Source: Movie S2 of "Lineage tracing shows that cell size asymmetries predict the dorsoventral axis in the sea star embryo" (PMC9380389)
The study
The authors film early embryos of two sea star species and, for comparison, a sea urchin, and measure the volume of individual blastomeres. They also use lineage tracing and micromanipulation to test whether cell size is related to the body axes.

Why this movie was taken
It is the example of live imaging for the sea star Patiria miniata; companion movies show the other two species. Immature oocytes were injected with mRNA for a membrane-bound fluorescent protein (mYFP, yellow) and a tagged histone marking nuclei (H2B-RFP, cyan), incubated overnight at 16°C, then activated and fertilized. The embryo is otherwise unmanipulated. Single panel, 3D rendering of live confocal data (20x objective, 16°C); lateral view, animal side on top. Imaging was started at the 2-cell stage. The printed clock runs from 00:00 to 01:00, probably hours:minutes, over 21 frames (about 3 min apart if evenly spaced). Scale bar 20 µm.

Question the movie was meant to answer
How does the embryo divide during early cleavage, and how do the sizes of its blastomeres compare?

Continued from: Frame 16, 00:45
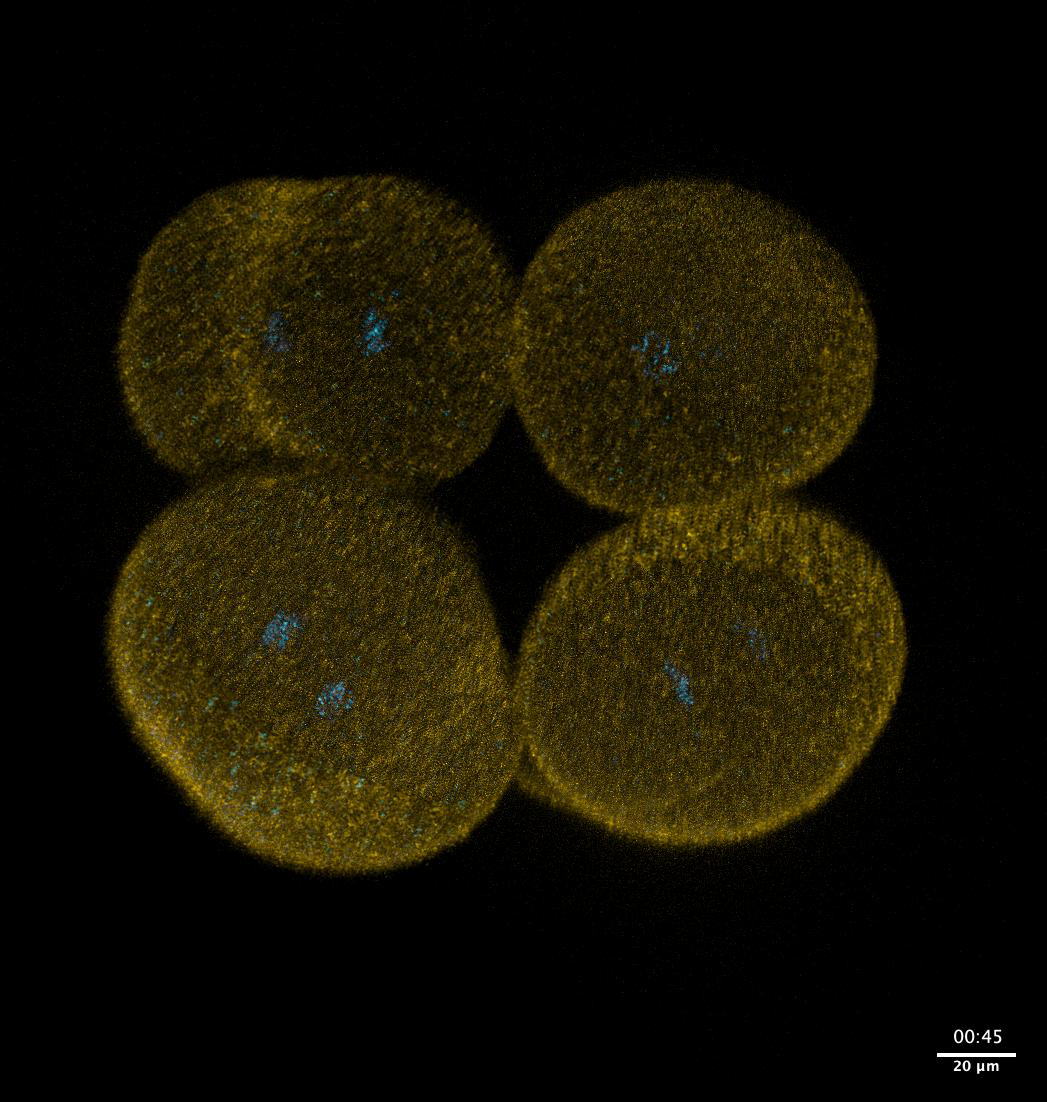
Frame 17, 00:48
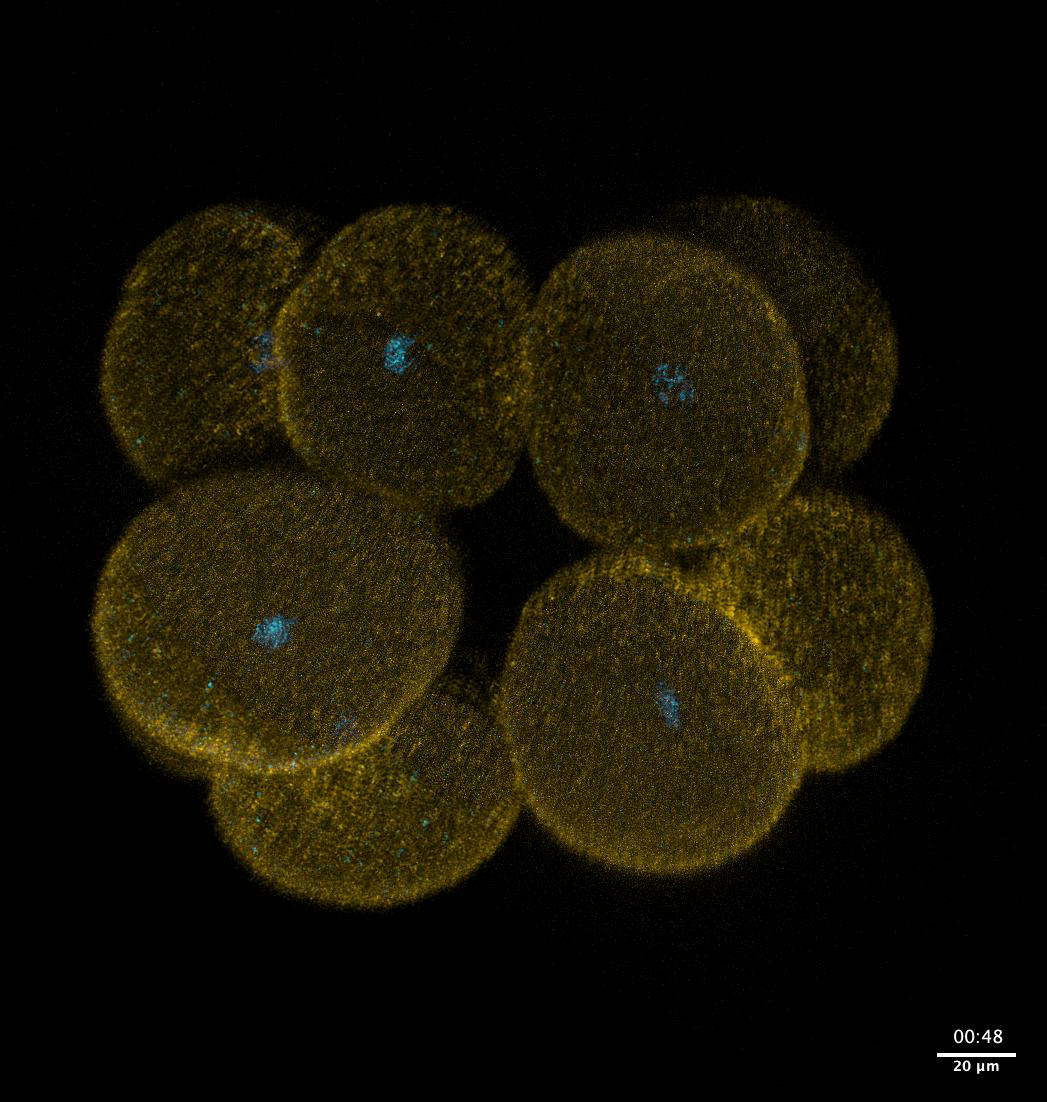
All four visible blastomeres have furrowed within this interval, putting eight cells clearly in view. Contractile rings, probably placed by midzone and aster RhoA signalling, have turned each cell into two rounded lobes. Separation continues, with H2B sets now about 34 µm apart in the upper left pair and 29 µm in the lower left, as spindle elongation and then aster pulling would produce. The chromatin is still compact, fitting late anaphase or telophase; abscission can't be seen. The upper right cell's chromosome ring now sits in a nearer daughter that overlies its sister, confirming an end-on spindle.

As the lower left cell narrows, another curved membrane edge is exposed behind its nearer daughter, separated by a notch from the other daughter's outline. This is probably a further blastomere that the undivided cell had hidden. If so, the eight visible cells are the front of a larger embryo, and this was its fourth cleavage; two tiers of an eight-cell embryo in an oblique polar view remain the alternative. At fourth cleavage a sea urchin makes micromeres, but no tiny daughter appears here.

The nearer lower left cell looks largest, about 94 by 77 µm against roughly 63–76 by 78–82 µm for the others, but overlap and tilt prevent volume comparison.

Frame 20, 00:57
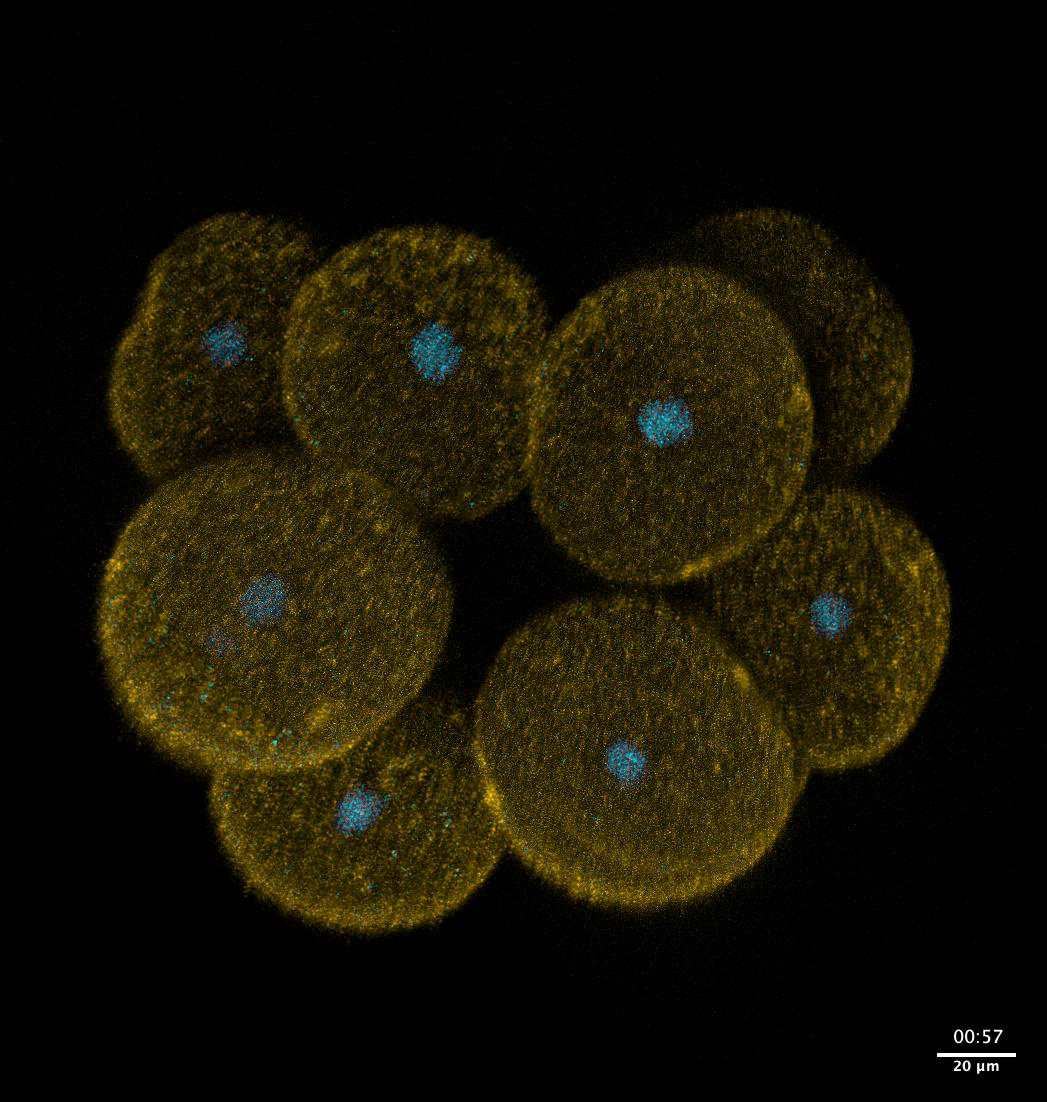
The eight visible blastomeres are leaving mitosis, rebuilding interphase nuclei and carrying them toward the cell centres. Compact H2B becomes rounder patches about 10–15 µm across: the upper right ring fills in by 00:54, and the nearer lower right bar rounds up by 00:57. Falling Cdk1 activity probably lets chromatin decondense and envelopes re-form and import protein.

Sister nuclei now lie roughly 53 µm apart in the upper left pair, 59 µm in the lower left and 64 µm in the lower right, whose rear nucleus comes into view at 00:51. Dynein-pulled asters probably move them, as proposed after the previous division. The nuclei in the nearer cells end within about 4–7 µm of the middle of their outlines.

No new furrow forms, and the cells stay rounded around the central gap. A small dome of membrane also shows between the two lower cell pairs, and a faint second H2B patch emerges in the nearer lower left cell's outline from about 00:54 and strengthens by 00:57. With the edge behind that cell, the patch is probably the nucleus of a deeper blastomere moving into the rendered depth, as the rear lower right nucleus did; a polar body or stray chromatin is also possible. The nearer lower left cell still looks largest, but outlines cannot settle volume.

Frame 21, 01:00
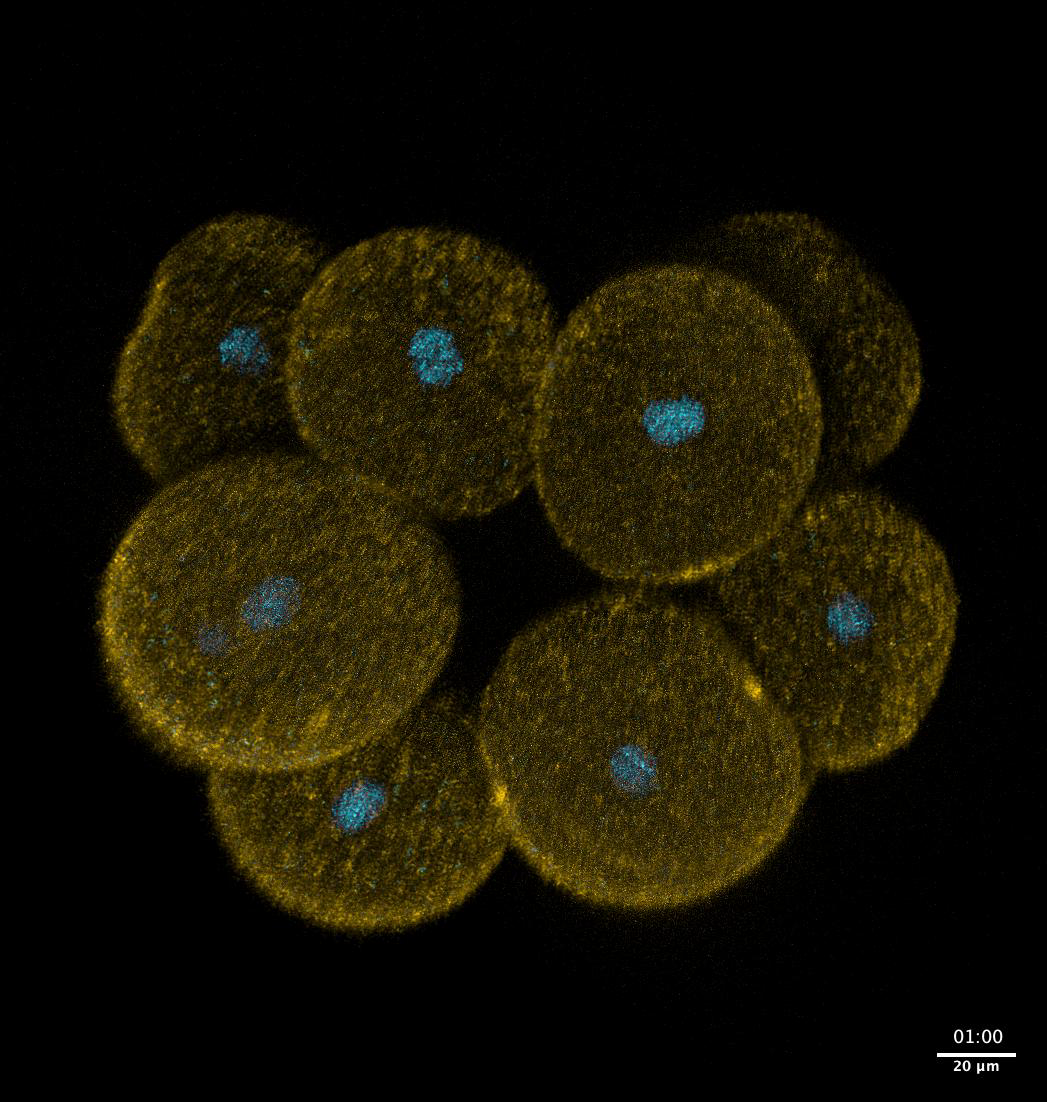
The eight visible blastomeres are in the brief interphase before their next mitosis, and the nuclei are still swelling. In the lower right pair, H2B patches grow from about 10 to 12 µm, while the nearer upper right patch widens from about 14 to 16 µm. Nuclear import, and probably DNA replication, would account for this. No clear plate appears; the lobed outlines could be chromosomes beginning to condense or incompletely merged nuclear lobes.

Outward nuclear travel has mostly ended. Lower right sisters separate slightly further, to about 67 µm, but the upper left and lower left pairs draw together by about 3 µm, perhaps as centring ends. Similar nuclei at 00:33 preceded mitosis, so another is probably near.

The second H2B patch in the lower left grows brighter again while neighbouring nuclei swell. This fits a deeper nucleus better than inert debris, although its identity is not proved.

The movie shows no tiny daughters or strongly off-centre cleavage, though modest volume differences remain possible. If the embryo now has about sixteen cells, half of them in view, fourth cleavage has passed without the micromeres that sea urchins make at this stage and other echinoderms lack (PMC6706577). If only eight cells exist, that cleavage is still to come.

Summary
This *Patiria miniata* embryo partitions maternal cytoplasm by rapid, growth-free divisions, probably driven by Cdk1–cyclin oscillations. Two visible cells with round nuclei (00:00) condense H2B by 00:09, form metaphase plates by 00:12 and split sister sets by 00:18. Actomyosin rings presumably then cut both, putting four cells in view by 00:21. Nuclei reassemble and move 60–90 µm apart toward the cell centres (00:24–00:33), too far for anaphase alone, so telophase asters, probably pulled by dynein, likely carry them.

The next mitosis begins by 00:36, separates chromatids at 00:42–00:45 and leaves eight visible cells by 00:48. Nuclei re-form and recentre by 00:57, then swell until 01:00. The two rounds of furrowing are 27 minutes apart, leaving little room for gap phases. Asters probably centre nuclei before each spindle assembles, so the cuts fall near mid-cell. The cells stay rounded around an open central gap, as expected from the loose early adhesion of sea star blastomeres (PMC9521734).

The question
The visible blastomeres divide nearly synchronously from two to four to eight, each furrow passing between sister chromatin sets near mid-cell (00:18–00:21, 00:45–00:48). The total cell number is less certain. Imaging began at the two-cell stage, but confocal depth covers about half a sea star embryo (PMC9521734). A second edge behind the right cell from 00:00, another behind the lower left cell from 00:48, and an extra H2B patch from about 00:54 suggest hidden blastomeres. With animal up, the first filmed spindles lie along the animal–vegetal axis, fitting a third cleavage. The filmed divisions are therefore probably 4→8 and 8→16 with only the front half visible; 2→4→8 in a polar view is not excluded.

The size question is answered only partly. There is no tiny cell, and if the second filmed division is the fourth cleavage, it makes no micromeres. Sizes are still not plainly equal: at 00:33 the lower daughters' outlines exceed their upper sisters' by about 30% (left) and 10% (right), and the nearer lower left cell remains the largest. Overlap, tilt and incomplete depth prevent volume comparison.

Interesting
1. A timing lead may be inherited. The left cell leads the first filmed anaphase, and both its visible daughters start the next one before the lower right cell. At 01:00, the nearer upper nuclei are larger than the lower right ones. Volume or inherited cytoplasm could set the timing. Confidence: moderate for the lag, low for the cause. Test: time envelope breakdown against segmented volume and lineage in many embryos.

2. Spindles of the second filmed division point in different directions: nearly end-on in the upper right, more sideways elsewhere. Cells may follow their own shape or axis at a fourth cleavage, or weak adhesion may let them rotate. Confidence: moderate, given the oblique view. Test: label microtubules, mark the animal pole, and compare embryos with altered adhesion or confinement.

3. A second H2B patch emerges in the nearer lower left cell's outline from about 00:54 and strengthens to 01:00. A nucleus of a deeper blastomere is most likely, since a membrane edge lies behind that cell; a polar body or micronucleus remains possible. Confidence: high that it is real, moderate on identity. Test: inspect the z-slices, count all nuclei, and trace the patch backward.

